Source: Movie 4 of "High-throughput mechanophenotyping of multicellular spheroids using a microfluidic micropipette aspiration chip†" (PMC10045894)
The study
The authors build a PDMS chip in which cell spheroids sit in pockets and are sucked by hydrostatic pressure into narrow aspiration channels (50 µm wide), to measure their viscoelastic behaviour.

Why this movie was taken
It is a control on channel surface treatment. Chips are normally coated with pluronic F-127 to prevent cell adhesion to the PDMS; this one was not. One spheroid of MCF10A human mammary cells is filmed in brightfield (no fluorescent marker) at 37 °C. The rounded pocket is below and the straight aspiration channel runs upward from it. A pressure of 1500 Pa is applied for the first 10 min and then removed. The printed clock runs from 0 to about 20 min over 121 frames, about 10 s apart. Scale bar 50 µm.

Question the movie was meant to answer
Without the coating, how does the spheroid change shape and position while pressure is applied and after it is removed, and how quickly?

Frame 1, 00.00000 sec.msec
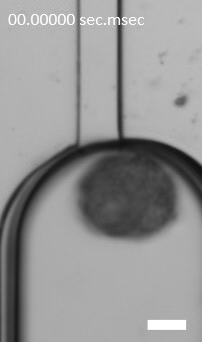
The MCF10A spheroid is a small ball of non-tumorigenic human mammary epithelial cells. In epithelial aggregates like this, E-cadherin junctions tie neighbouring cells together and the contractile actomyosin cortex gives the ball an effective surface tension, which rounds it up and resists deformation. Suction into a channel narrower than the spheroid typically draws in a tongue of tissue: an initial elastic stretch of cells and junctions, then slower viscous creep as cells deform further and slip past one another. When the pressure is released, stored elasticity and surface tension should pull the tongue back. Here the walls lack pluronic, so proteins from the medium could adsorb to the PDMS and let integrins grip it. The test is whether such adhesion, or friction, slows entry or holds the tissue in place afterwards.

At time zero the spheroid is still essentially undeformed: compact and nearly round, about 125 µm across, more than twice the channel width, with a mostly smooth margin that suggests cohesive cells. It already rests near the channel mouth, somewhat off its axis, but no tissue is visible inside the channel. The dark pocket rim hides the exact contact, so whether the cells already touch or adhere to the wall cannot be told. Dense, unlabelled tissue darkens the interior and hides individual cells.

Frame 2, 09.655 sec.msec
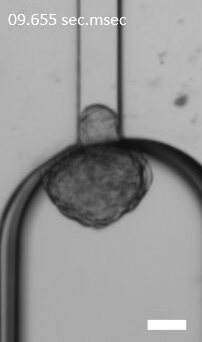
The spheroid yields to suction almost at once: within about 10 s it has slid sideways to centre itself over the channel mouth and sent in a round-capped tongue of tissue about 50 µm long. That is too fast for cells to crawl or remodel junctions much, so this is probably mainly the elastic phase, with cells and cortices stretching and some fast viscous flow. Because the tongue has passed a simple hemispherical cap (about 25 µm), the suction evidently exceeds the tissue's surface tension. The tongue stays joined to the body, so cell–cell adhesion is bearing the load. The body left outside is wider, pressed against the pocket wall, and tapers away from the mouth.

The spheroid's slide shows it was not firmly anchored, and the bare PDMS did not block entry. The smooth margin noted earlier was partly defocus: the surface now looks uneven, with a thin, translucent bulge on one flank, perhaps loosely attached cells or a bleb.

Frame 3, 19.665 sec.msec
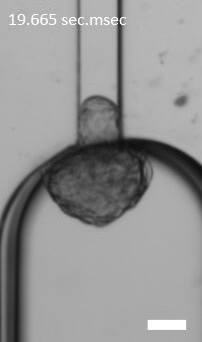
The spheroid keeps flowing into the channel but much more slowly, as expected when the initial elastic stretch gives way to creep. The tongue gains only about 10 µm, to roughly 60 µm, so its mean speed falls from about 5 to 1 µm/s. The tissue is probably now limited by viscous resistance as cells squeeze through the mouth and shift against one another; delayed elastic stretching, or wall friction, could also slow it.

The body feeds this advance: its far end moves about 3 µm toward the mouth while its flanks stay spread against the pocket wall. A dark feature beside the channel wall, just behind the cap, moves forward about as far as the tip. Cells there are apparently sliding along the bare PDMS rather than being held by it, although drag is not excluded. The translucent flank bulge barely changes, so it is not a rapidly growing bleb.

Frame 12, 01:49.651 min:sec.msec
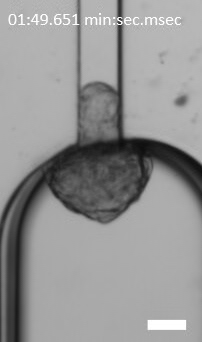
The spheroid keeps creeping into the channel but is slowing steadily: the tongue grows from about 60 to 80 µm, with its tip moving at roughly 0.35 µm/s early in the interval and under 0.1 µm/s by the end. A simple viscous tissue under constant pressure would settle to a steady speed, so elastic resistance is probably still building up as cells and junctions stretch, or drag is rising as more tissue touches the wall. Actomyosin stiffening under load is also possible, and these cannot be separated here.

Cells at the bare PDMS are still sliding: the dark feature behind the cap advances most of the way with the tip until it fades, lagging only slightly. This supports drag at most, not firm anchorage. The body supplies the tissue, its far pole drawing in about 5 µm and becoming more pointed behind a crease, probably as surface cells are pulled toward the mouth. The tongue stays continuous, so junctions still hold, and the flank bulge persists.

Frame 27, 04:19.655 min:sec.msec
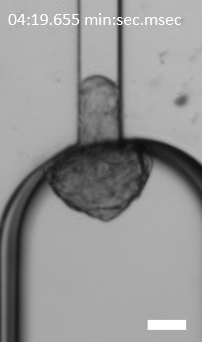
The spheroid is now in slow, nearly steady creep. The tongue lengthens from about 80 to 88 µm, with its tip moving at roughly 0.06 µm/s early in the interval and 0.05 µm/s late. The steep slowing noted earlier has mostly levelled off, so much of the elastic stretch is probably spent and the tissue is flowing more like a viscous fluid as cells deform and slip past one another. The small remaining slowdown leaves room for drag, continued stiffening or delayed elasticity.

Inside the tongue, a dark spot partway back from the cap and a pale patch beside the same wall advance about as far as the tip, so this tissue moves largely as a unit. Along the opposite wall, however, tissue nearer the mouth advances only about 6 µm against the tip's 8 to 9 µm, while tissue on the axis at most of those depths advances 8 to 9 µm. That shear is what drag from one wall would produce, although uneven entry past the mouth could do the same. Bare PDMS has still not pinned these cells after four minutes. The far pole draws in about 3 µm, while the flanks and bulge barely change.

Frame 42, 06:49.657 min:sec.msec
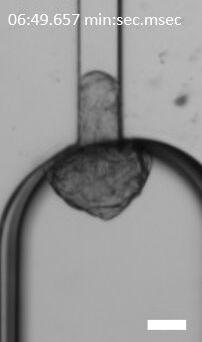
The spheroid stays in slow creep, still decelerating slightly: the tongue lengthens from about 88 to 94 µm, and its mean tip speed falls to about 0.04 µm/s, without visible jumps or stalls. Small rearrangements among deformed cells probably carry this flow. The earlier description of nearly steady creep still fits, but the residual slowing means a constant-viscosity fluid is not the whole story; delayed elasticity, cytoskeletal stiffening or drag over a growing wall contact could each contribute.

The bare PDMS still does not pin the front. The cap keeps its rounded profile while its edges advance along both walls with the tip, and tissue on the axis advances most of the way with it. The lag along the wall away from the bulge persists nearer the mouth, where tissue advances 4 to 5 µm against the tip's 6 µm. Any adhesive bonds are therefore probably weak, or breaking and re-forming as cells slide, and plain friction would look the same. The body still feeds the tongue, its far pole drawing in about 2 µm, while the flanks and bulge scarcely change.

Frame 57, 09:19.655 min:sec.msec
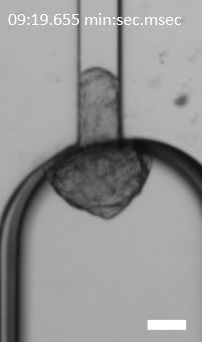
The spheroid is still creeping under suction, but ever more slowly. The tongue lengthens only from about 94 to 98 µm, a mean tip speed near 0.03 µm/s, with no clear jump or slip. Roughly half its length entered in the first 10 s, and the last few minutes have added little. The cell network is therefore probably near a balance in which stretched cortices and junctions carry much of the load, leaving slow cell rearrangement to supply the rest. Rising wall drag or active actomyosin stiffening could look the same.

Wall drag is now more plausible on one side. The fold behind the cap and the dark spot beside the bulge-side wall still advance nearly as far as the tip, but tissue nearer the mouth along the opposite wall advances only about 1.5 to 2.5 µm against the tip's 4.5 µm, a larger relative lag than before. Even there the cells keep sliding, so they are slowed rather than pinned. The body barely responds, its far pole drawing in by about 1 µm. Weak or slowly maturing adhesion is possible; the coming pressure release will test whether the tissue can slide back.

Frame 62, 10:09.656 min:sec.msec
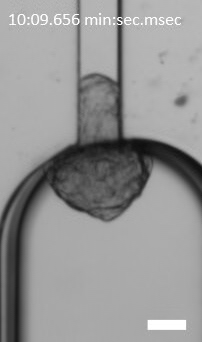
The spheroid begins to recoil. After creeping forward another micrometre or so, the tongue reverses within a single 10 s step around the 10 min mark, when suction was due to be removed. It shortens from about 99 to 90 µm, at roughly 0.9 µm/s or more, some 30 times faster than the preceding creep and in the opposite direction. Cell crawling would be too slow, so stretched cortices and junctions are probably releasing stored elastic energy, with surface tension helping.

The fold behind the cap and the dark spot beside the wall slip back about as far as the tip, and so, nearly, does the tissue along the opposite wall that lagged during creep. The far pole moves out about 3 µm as tissue re-enters the body. The bare PDMS has therefore not locked these cells in place. Yet this recoil is less than a fifth of the 50 µm that entered in the first 10 s. Cell rearrangement may have dissipated much of the stored strain, or drag and weak adhesion may be slowing its release; the exact release time is also uncertain.

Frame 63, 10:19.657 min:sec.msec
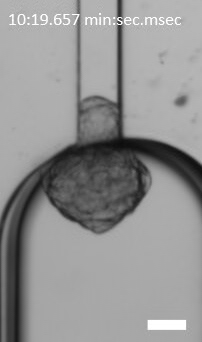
The spheroid's recoil has accelerated: the tongue shortens from about 90 to 62 µm in 10 s, near 3 µm/s. About 37 of its 99 µm have now been recovered in roughly 20 s. The previous frame therefore probably caught only the start of release, and its small recoil was not good evidence that most of the stored strain had been lost. Stretched cortices and junctions are probably still springing back, helped by surface tension, although residual backflow as the pressure equalises could contribute.

Tissue leaving the channel refills the body, whose far pole moves out about 16 µm and swings toward the channel axis. The flank carrying the translucent bulge draws away from the pocket wall, so the body is deepening rather than staying flattened there. The cap keeps its rounded shape and its edges retreat along both walls with the tip, leaving no visible trailing strands. Ten minutes on bare PDMS has thus not produced firm anchorage, though drag may still slow the slide.

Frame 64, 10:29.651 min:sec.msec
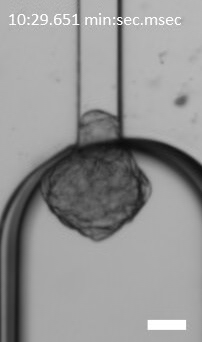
The spheroid is still recoiling but has begun to slow: the tongue shortens from about 62 to 44 µm, at roughly 1.8 µm/s compared with nearly 3 µm/s in the previous step. About 55 of its 99 µm have now been recovered within 30 s, slightly more than entered in the first 10 s of suction. Some of the later creep was therefore probably delayed elastic stretch rather than permanent cell rearrangement, although surface tension can also drive this return. The slowing suggests that stored tension is running down against tissue viscosity, with wall drag possibly contributing.

The cap and the fold behind it retreat together, so cells still slide along the bare PDMS without visible trailing strands. The far pole moves out another 10 µm and the bulge-bearing flank peels farther from the pocket wall, while the opposite flank stays against it. The pointed pole and crease persist, so surface cells have not yet relaxed into a round body.

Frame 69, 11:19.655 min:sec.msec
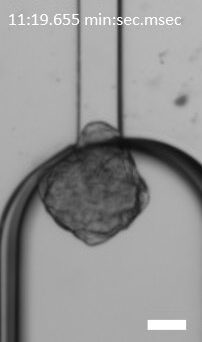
The spheroid is now in the slow tail of its recoil. The tongue shortens from about 44 to 29 µm, its retreat fading from roughly 0.7 to 0.1 µm/s over 50 s without reversal or sudden slips. About 70 of its 99 µm have been recovered. Such a smooth decay is expected when leftover elastic and surface tension work against tissue viscosity; wall drag could also slow it.

The cap no longer retreats evenly: its edge separates from one wall, leaving a narrow gap, while the edge on the bulge-bearing side still meets the opposite wall near the mouth. Adhesion or friction there is possible, but the tilt could also come from the body shifting. The body moves slightly toward the pocket wall, and its far pole moves out about 6 µm and swings about 8 µm off the channel axis. Its persistent point, crease and translucent bulge show that the surface cells have not rounded up.

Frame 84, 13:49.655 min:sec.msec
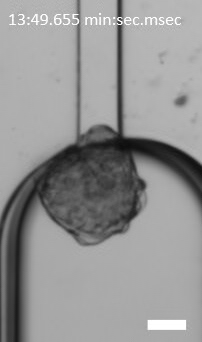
The spheroid's recoil has almost run out. The tongue shortens only from about 29 to 25 µm, mostly before about 12:40, then barely moves, leaving about a quarter of its peak length unrecovered. Stored elastic tension is probably largely spent, and cell rearrangement during creep may account for the remaining bulge.

The cap narrows into a dome with low shoulders near the channel corners. Its edges fall back at least as far as its centre: about 9 µm along the wall where the gap opened and about 4 µm along the other, against 4 to 5 µm in the middle. The wall is therefore not holding the edges while the centre withdraws. Tissue resting against the corners, or folded surface cells, could leave the shoulders; weak adhesion there is possible but not shown.

The spheroid pivots at the mouth: its far pole swings about 5 µm off-axis without extending, while the cap shifts slightly the other way. A small dark knob becomes distinct beside the translucent bulge, and the far margin becomes more scalloped. Surface cells are probably rounding up individually as tension falls, although tilt or a focus change could contribute.

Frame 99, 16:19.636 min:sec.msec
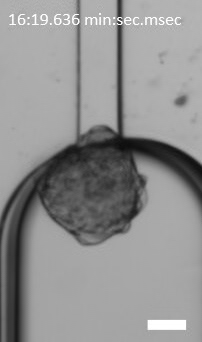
The spheroid has essentially stopped moving: the remaining tongue stays near 25 µm, shortening by no more than about 1 µm in 2.5 min, and the far pole and tilted body hold their positions. Any fast elastic recoil is therefore over, and the forces still acting on the tissue are nearly balanced or working against a very slow process. In other cell aggregates, rounding driven by surface tension against tissue viscosity takes hours (fusing pairs are still merging after 3 h and are finished by 72 h, PMC3563668), so this plateau need not mean permanent deformation.

The low shoulders persist at the channel corners and the spheroid stays seated at the mouth. Weak adhesion to bare PDMS, friction, wedging or a small residual pressure could each hold it there.

Only the surface cells on the free flank change visibly: the knob puts out a pale lobe that grows steadily toward the channel mouth by about 5 µm, while the translucent bulge beside it spreads outward by 1 to 2 µm at most. A surface cell is probably swelling, blebbing or spreading. Typical blebs expand within 10 to 30 s and retract over 1 to 2 min (PMC4632591), so minutes of steady growth would be slow for a single bleb.

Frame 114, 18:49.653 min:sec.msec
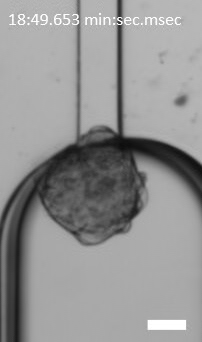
The spheroid remains on its plateau almost nine minutes after release: the tongue shortens by about 1 µm at most, to roughly 24 µm, while the far pole and tilted body stay put. Any remaining shape recovery must therefore be very slow. Cells that changed neighbours during creep may hold the bulge until surface tension rounds it up, but weak grip on the bare PDMS or wedging at the mouth would also keep it there. The shoulders at the channel corners neither spread nor let go, so adhesion is not visibly growing.

At the cap, a curved boundary beneath the outer margin becomes clearer, leaving a thin, pale rim. Surface cells there may be rounding or blebbing slightly as they settle, although a small focus change could also reveal it. On the free flank the pale lobe beside the knob creeps another 2 to 3 µm toward the mouth but is clearly slowing, and the translucent bulge scarcely changes. Slow growth without retraction fits a surface cell swelling or spreading better than cyclic blebbing.

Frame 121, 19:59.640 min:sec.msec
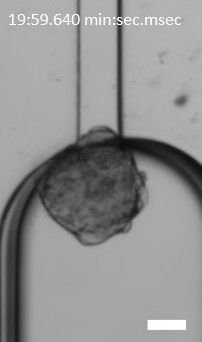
The spheroid does not visibly change over this last 70 s: the remaining tongue holds at about 24 µm, and the tilted body, far pole and corner shoulders keep their places. Ten minutes after release its recovery is therefore effectively stalled on this timescale, with about three quarters of the 99 µm recovered, most of that in the first 80 s. The pale rim at the cap also persists without growing or shrinking. Blebs in other cells usually swell and retract within a minute or two, so this is more likely a settled surface cell than active blebbing.

Taken together, the MCF10A tissue behaved as a cohesive viscoelastic solid-like mass with slow creep, and bare PDMS prevented neither its entry nor its rapid slide back. The leftover bulge could reflect cells that rearranged during creep, weak wall adhesion or wedging at the mouth; only comparison with a pluronic-coated channel could separate a coating effect.

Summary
The MCF10A spheroid behaved as one cohesive mass, presumably held together by cell–cell junctions and contractile cortices. At time zero it was nearly round. By about 10 s of suction it had centred on the mouth and sent in a 50 µm tongue, probably by elastic stretching of cells and junctions with some rapid flow. It then crept ever more slowly, reaching about 60 µm at 20 s, 80 µm at 1:50, 88 µm at 4:20 and 98 µm at 9:20. Deforming and slipping cells probably carried this creep, while elastic resistance, cytoskeletal stiffening or wall drag slowed it. Tissue near the mouth along one wall lagged increasingly behind the tip, which fits drag on that side, but it kept sliding.

Around 10:00 the tongue peaked near 99 µm, then recoiled at up to 3 µm/s: 62 µm at 10:20, 44 µm at 10:30 and 29 µm at 11:20. Stored elastic tension probably drove this, helped by surface tension. From about 13:50 the spheroid was almost static, tilted at the mouth, with 24–25 µm of tissue still inside.

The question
The movie answers most of it. It shows the course of shape and position clearly: half the final length enters within 10 s, creep slows until about 10 min, and roughly 70% of the length is recovered within 80 s of release and 75% by 13:50 (see 0:00, 0:10, 4:20, 10:10–11:20, 13:50 and 19:59). Uncoated PDMS did not prevent entry or rapid return, and the spheroid stayed seated at the mouth, tilted and incompletely rounded. The authors likewise conclude that surface treatment probably does not govern the fast retraction.

The paper's companion MCF10A movie, presumably in a coated chip and with 100 Pa kept on, helps. That spheroid also recoils within seconds, against the remaining suction, so backflow is an unlikely driver. It also ends tilted at the mouth with some tissue still inside, so a leftover bulge need not mean adhesion to bare PDMS, although 100 Pa could hold it there. Its recoil is quicker: almost 90% of its retraction is done by 10:20, compared with about half here. That would fit extra drag on bare PDMS, but these are single spheroids of different size, filmed every 10 s, with uncertain release times. Adhesion, friction, wedging and rearranged cells therefore remain unseparated. Which of the two MCF10A files is which rests on file order; the two earlier files match their descriptions.

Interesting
First, the 55 µm recovered within 30 s of release slightly exceeds the first 10 s of entry. Part of the creep may be delayed elasticity in the cell network rather than permanent flow. Confidence is moderate, because surface tension also pulls back. Varying the hold time and inhibiting myosin with blebbistatin would test this.

Second, during creep the tissue near the mouth on one wall advanced only about two thirds as far as the tip, and less than that by the end, while the axis and the other wall mostly kept pace; on release it slid back nearly with the rest. One-sided drag is likely, adhesion only possible. The edges of the cap later retreated at least as far as its centre, so the shoulders left at the corners are not evidence of grip. Paired coated and uncoated channels, integrin-blocking antibody and paxillin staining would distinguish friction from adhesion.

Third, the margin carries creases, a translucent bulge and a knob, and after recoil it looks more scalloped. From about 13:00 a pale lobe grows beside the knob over several minutes, then slows, without retracting. A surface cell may be swelling, spreading or losing cohesion. Confidence is low because focus changed and nothing is labelled. Confocal imaging with membrane, E-cadherin, laminin and cell-death labels before and after suction would tell.

